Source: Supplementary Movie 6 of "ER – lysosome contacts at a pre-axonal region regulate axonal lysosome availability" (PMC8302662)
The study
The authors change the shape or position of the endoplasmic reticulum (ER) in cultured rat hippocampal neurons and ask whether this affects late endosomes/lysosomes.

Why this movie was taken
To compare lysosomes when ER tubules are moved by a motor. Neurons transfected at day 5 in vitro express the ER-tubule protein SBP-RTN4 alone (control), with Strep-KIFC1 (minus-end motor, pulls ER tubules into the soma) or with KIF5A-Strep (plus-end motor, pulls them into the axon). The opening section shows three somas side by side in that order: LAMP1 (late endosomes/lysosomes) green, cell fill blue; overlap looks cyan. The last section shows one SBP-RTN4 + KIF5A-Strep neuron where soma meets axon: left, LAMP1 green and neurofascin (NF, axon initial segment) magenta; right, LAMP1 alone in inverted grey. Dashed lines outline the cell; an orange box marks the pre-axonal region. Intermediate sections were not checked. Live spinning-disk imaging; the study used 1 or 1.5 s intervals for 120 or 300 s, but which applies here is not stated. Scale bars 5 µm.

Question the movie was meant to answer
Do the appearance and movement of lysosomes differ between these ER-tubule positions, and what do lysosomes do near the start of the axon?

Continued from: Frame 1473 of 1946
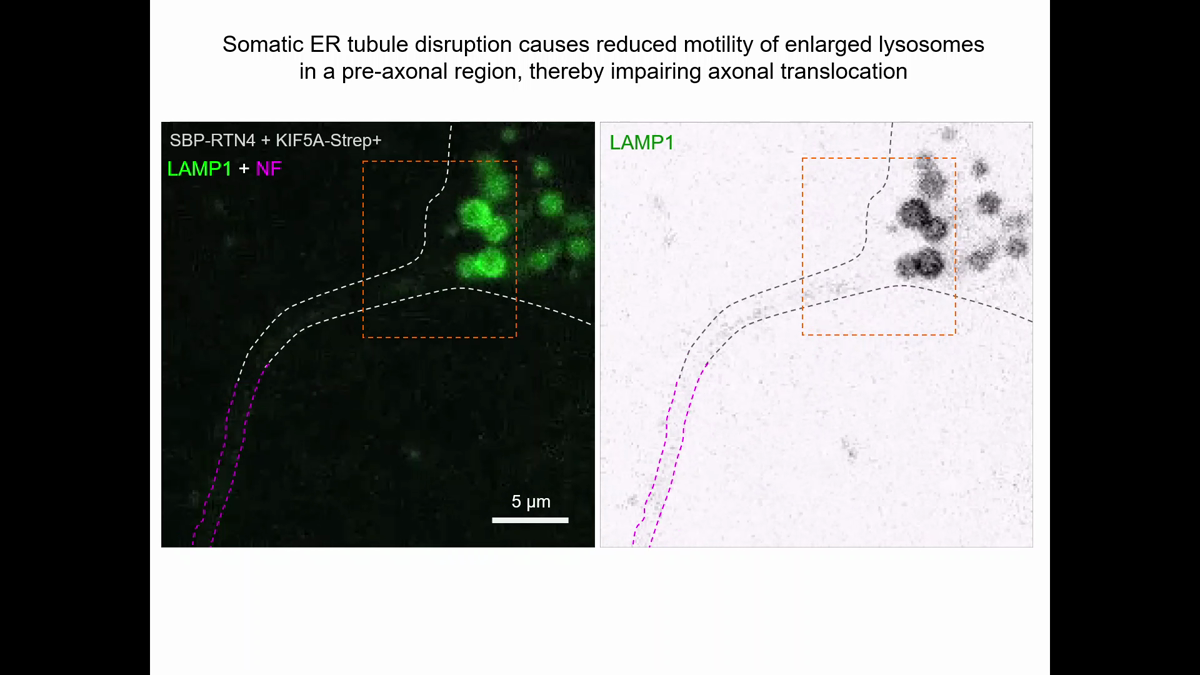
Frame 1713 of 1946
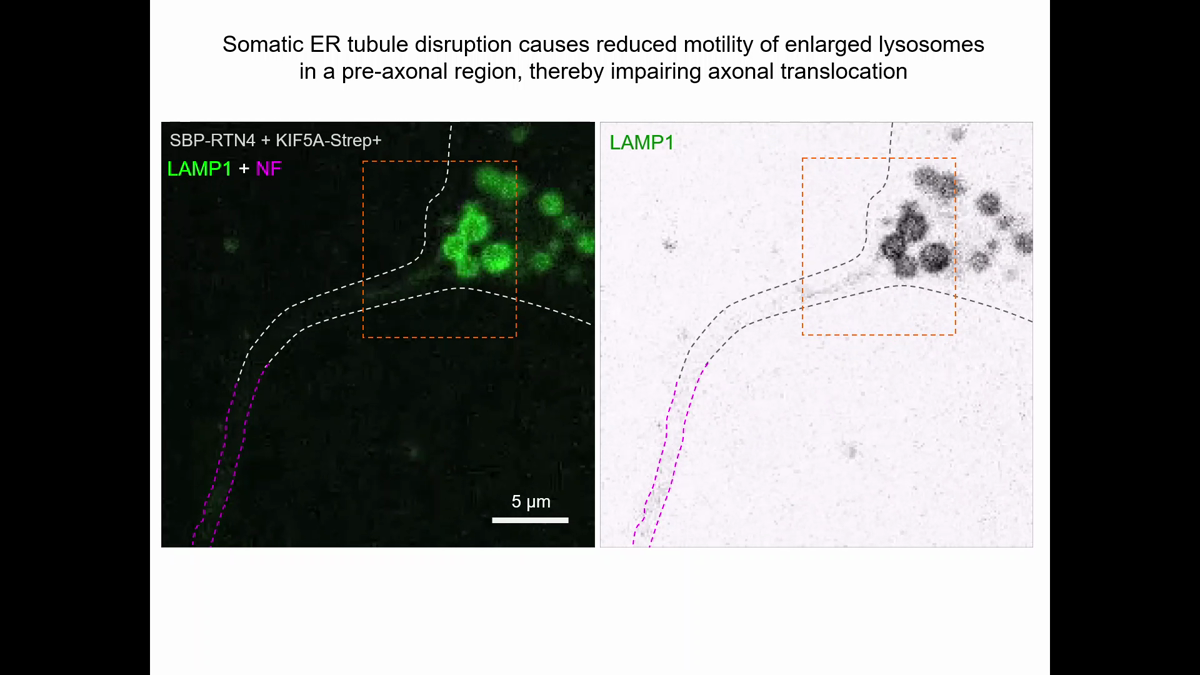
The enlarged lysosomes at the axon's mouth are shuffled into a new arrangement, still without entering. The row first closes into a column. Then an organelle that is probably the lower member of the pair swings roughly 2-3 µm to the axon-facing side and stays there for the rest of the interval. The smaller organelle parts from the lowest one and now sits against this displaced neighbour, so its contacts look like exchangeable docking. The lowest organelle barely moves. Motors can evidently shift these large bodies, but crowding, tethering or opposing pulls probably limit progress.

Thin carriers do what the large bodies do not. The streak already moving down the axon continues past the bend into the neurofascin-rich segment, some 16 µm from the cluster, completing an entry into the axon. Later a compact LAMP1 carrier runs about 10 µm the other way, from the distal axon toward the soma. Transport in both directions therefore still works.

By the end, another faint streak several micrometres long reaches from near the cluster into the axon's start; its connection to a large body is unresolved. The pattern fits a size limit on entry, without proving one.

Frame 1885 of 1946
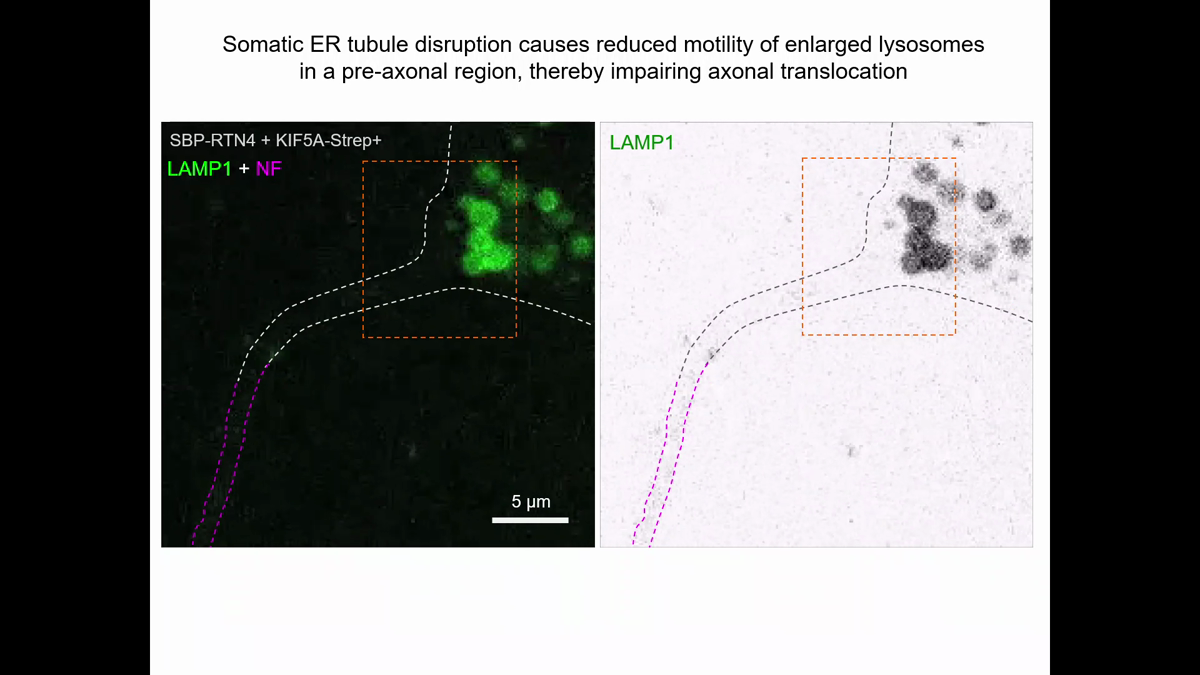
The large displaced lysosome at the axon's mouth is drawn back into the soma, so this excursion too was reversible. It moves back gradually, leaving a compact column in which the smaller organelle again lies against the lowest one. Boundaries inside the column blur, but tight packing explains this as well as fusion would. The large bodies fail to enter the axon, which fits recoil by tethering or opposing motors better than a complete failure to move.

Thin and small LAMP1 structures behave differently. Part of the streak at the axon's start separates from the signal beside the cluster and moves outward to about 8-10 µm before it fades, so it was probably a tubular carrier departing; where it broke free is not resolved. At the same time a compact LAMP1 carrier comes in from the distal axon, covers more than 10 µm toward the soma, slows, and parks where neurofascin starts to strengthen, remaining there to the end. It is therefore an axonal lysosome returning toward the soma and pausing, not one that has just left it. Another small organelle brightens briefly between column and cell edge, then dims without entering.

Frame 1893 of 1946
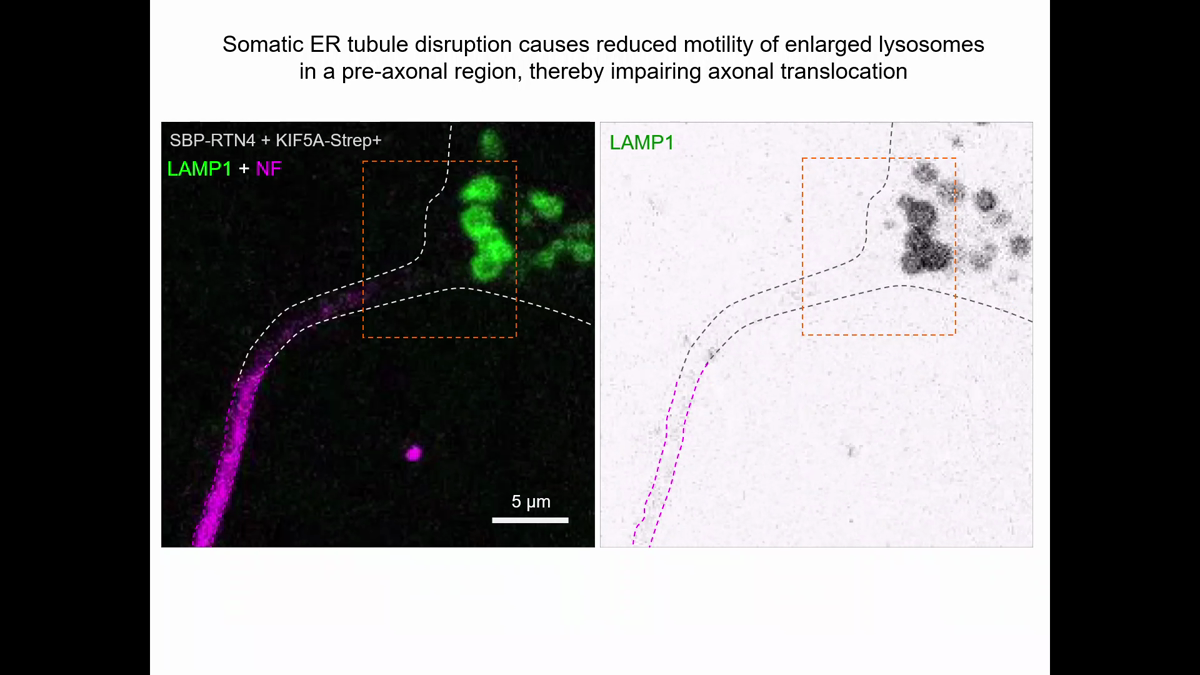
The lysosomes themselves did not change over this interval. The LAMP1-only view holds the final arrangement, while the neurofascin view has returned to what matches this cell's opening image, so the apparent unpacking of the column is not a sudden movement.

Having start and end together shows the net outcome. The enlarged lysosomes began as a row of touching bodies and ended as a tighter column, with the smaller organelle beside the lowest body, and the front of the cluster has shifted by less than about 1 µm. Excursions of up to about 3 µm therefore cancelled out, as expected if tethering, crowding or opposing motors oppose axonward pulling.

Neurofascin is weak through the axon's start and strong beyond the bend, so the large bodies stall well before the dense initial segment; that barrier is probably not what first stops them. The returning LAMP1 carrier is parked at the weak-to-strong transition. Its arrival along the axon was followed, so it is not background, although a neurofascin-bright spot outside the cell also gives faint LAMP1 signal. Since carriers crossed this transition in both directions earlier, its pause there need not mean a general block.

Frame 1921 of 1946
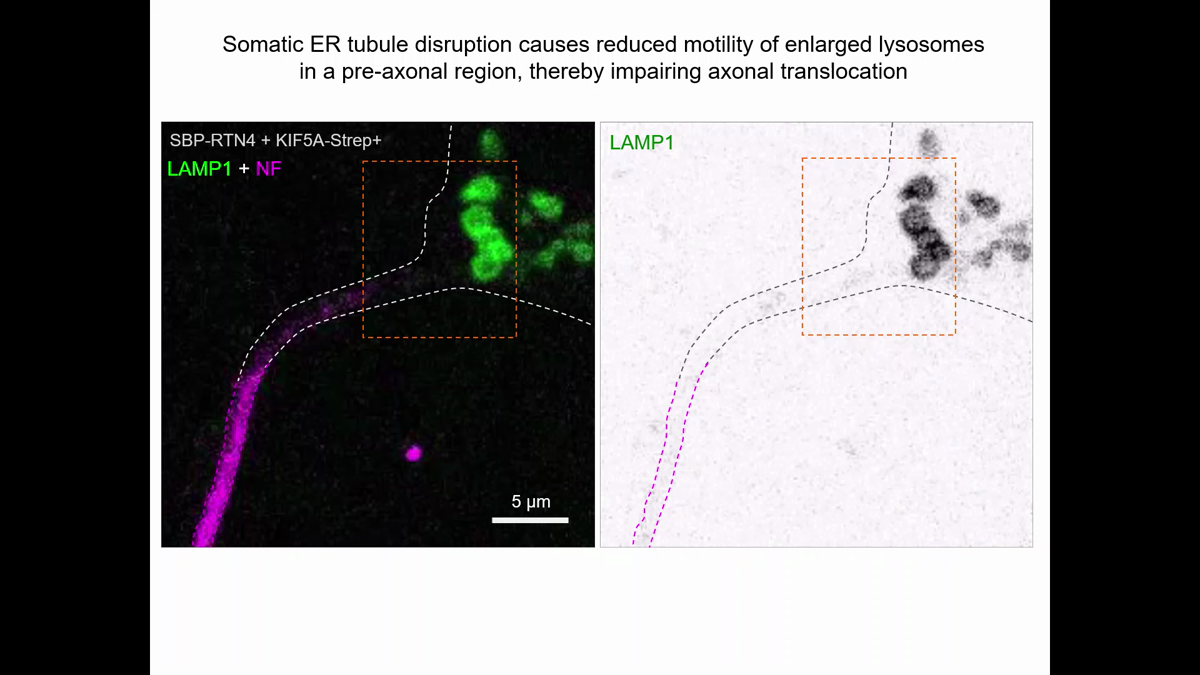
The lysosomes did not move between these frames: the LAMP1-only view has also returned to this cell's opening image, so the sudden change into separate bodies is a restart, not an unpacking of the column.

The comparison shows what the recording changed. The enlarged lysosomes began as a row with rims around dimmer lumens and ended as a tighter column, its lowest body displaced by less than about 1 µm. This shift is smaller than their excursions of up to about 3 µm and is not entry. Tethering, crowding or opposing motors still probably explain it.

The punctum at the edge of the axon is absent at the start, as expected for a carrier that came in from the distal axon late in the recording and paused; a focal shift would not have produced its long run along the axon. The opening image alone makes this axon look nearly empty, yet thin carriers passed through it in both directions. What fails here is entry of the large bodies, not all transport. Without a control neuron here, the link to displaced ER tubules rests on the study's other data.

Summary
Neuronal lysosomes fuse, divide and ride microtubules, and in other cells ER contacts promote endosomal tubule fission (PMC5412567). Here motors pull ER tubules toward the soma (KIFC1) or into the axon (KIF5A); the ER itself is not shown. From frame 1, the control soma holds mixed, mostly compact LAMP1 organelles, the KIFC1 soma a crowd of small ones, and the KIF5A soma rings up to about 1.7 µm across. Through frame 921, control lysosomes cluster, loosen and change shape, KIFC1 lysosomes reshuffle within their crowd while one larger body assembles at its edge, and KIF5A rings stay nearly fixed beside moving small organelles and tubules.

From frame 953, another KIF5A neuron shows enlarged lysosomes at the axon's mouth. They make reversible excursions of up to about 3 µm (frames 993-1885) without entering. Thin LAMP1 carriers do travel the axon: toward the soma near frames 1133-1230, 1573-1601 and 1725-1770, and outward at 1449-1509 and probably 1717-1745. After frame 1893 the display returns to the opening images. Each section appears to hold about 300 images; if taken at 1 s, clear runs are roughly 0.6-1.1 µm/s, plausible for motor transport.

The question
Partly. Appearance differs clearly between the three cells: enlarged rings with KIF5A, a crowd of small organelles with KIFC1, mixed sizes in the control. Movement differs too. The LAMP1 pattern persists best with KIF5A, less in the control and least with KIFC1, although small organelles exaggerate this. Excursions beyond 0.7 µm occur in about 13% of large KIF5A bodies tracked against 33% in the control, yet typical drift is equally small. The study's own quantification found no significant rise in somatic motility with KIFC1.

Near the axon, large lysosomes shift and recoil without entering, so they are restrained rather than immobile, while thin carriers still enter and return. Transport is thus size-selective here rather than abolished. There is no control axon in this movie; in the study's Movie 4, the KIF5A axon shown carries much less LAMP1 than the control and KIFC1 axons, but still some moving carriers. With one cell per condition and no ER signal, this movie cannot show that displaced tubules cause the defect.

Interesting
First, large lysosomes swing toward the axon and return (frames 1077-1233, 1329-1401, 1629-1857). This suggests elastic tethering or opposing motors rather than absent motors. I am confident of the excursions, not of their cause. Tracking them while acutely inhibiting dynein, or labelling microtubules and remaining ER, would test this.

Second, a tubular LAMP1 carrier several micrometres long leaves the pre-axonal region and reaches the neurofascin-rich segment (frames 1449-1509), and tubules also persist in the KIF5A soma. Thin membrane can evidently pass where large bodies do not. I am confident of the carrier's outward movement, unsure which organelle it came from. Faster volumetric imaging with photoactivated LAMP1 would show connection and cutting.

Third, large bodies stop well before neurofascin becomes strong, while a returning carrier parks at that transition (frames 1773-1885). The first restraint on large bodies therefore probably lies upstream of the dense initial segment. Disrupting the segment with ankyrin-G knockdown should then leave their stall unchanged but might alter the carrier's pause.

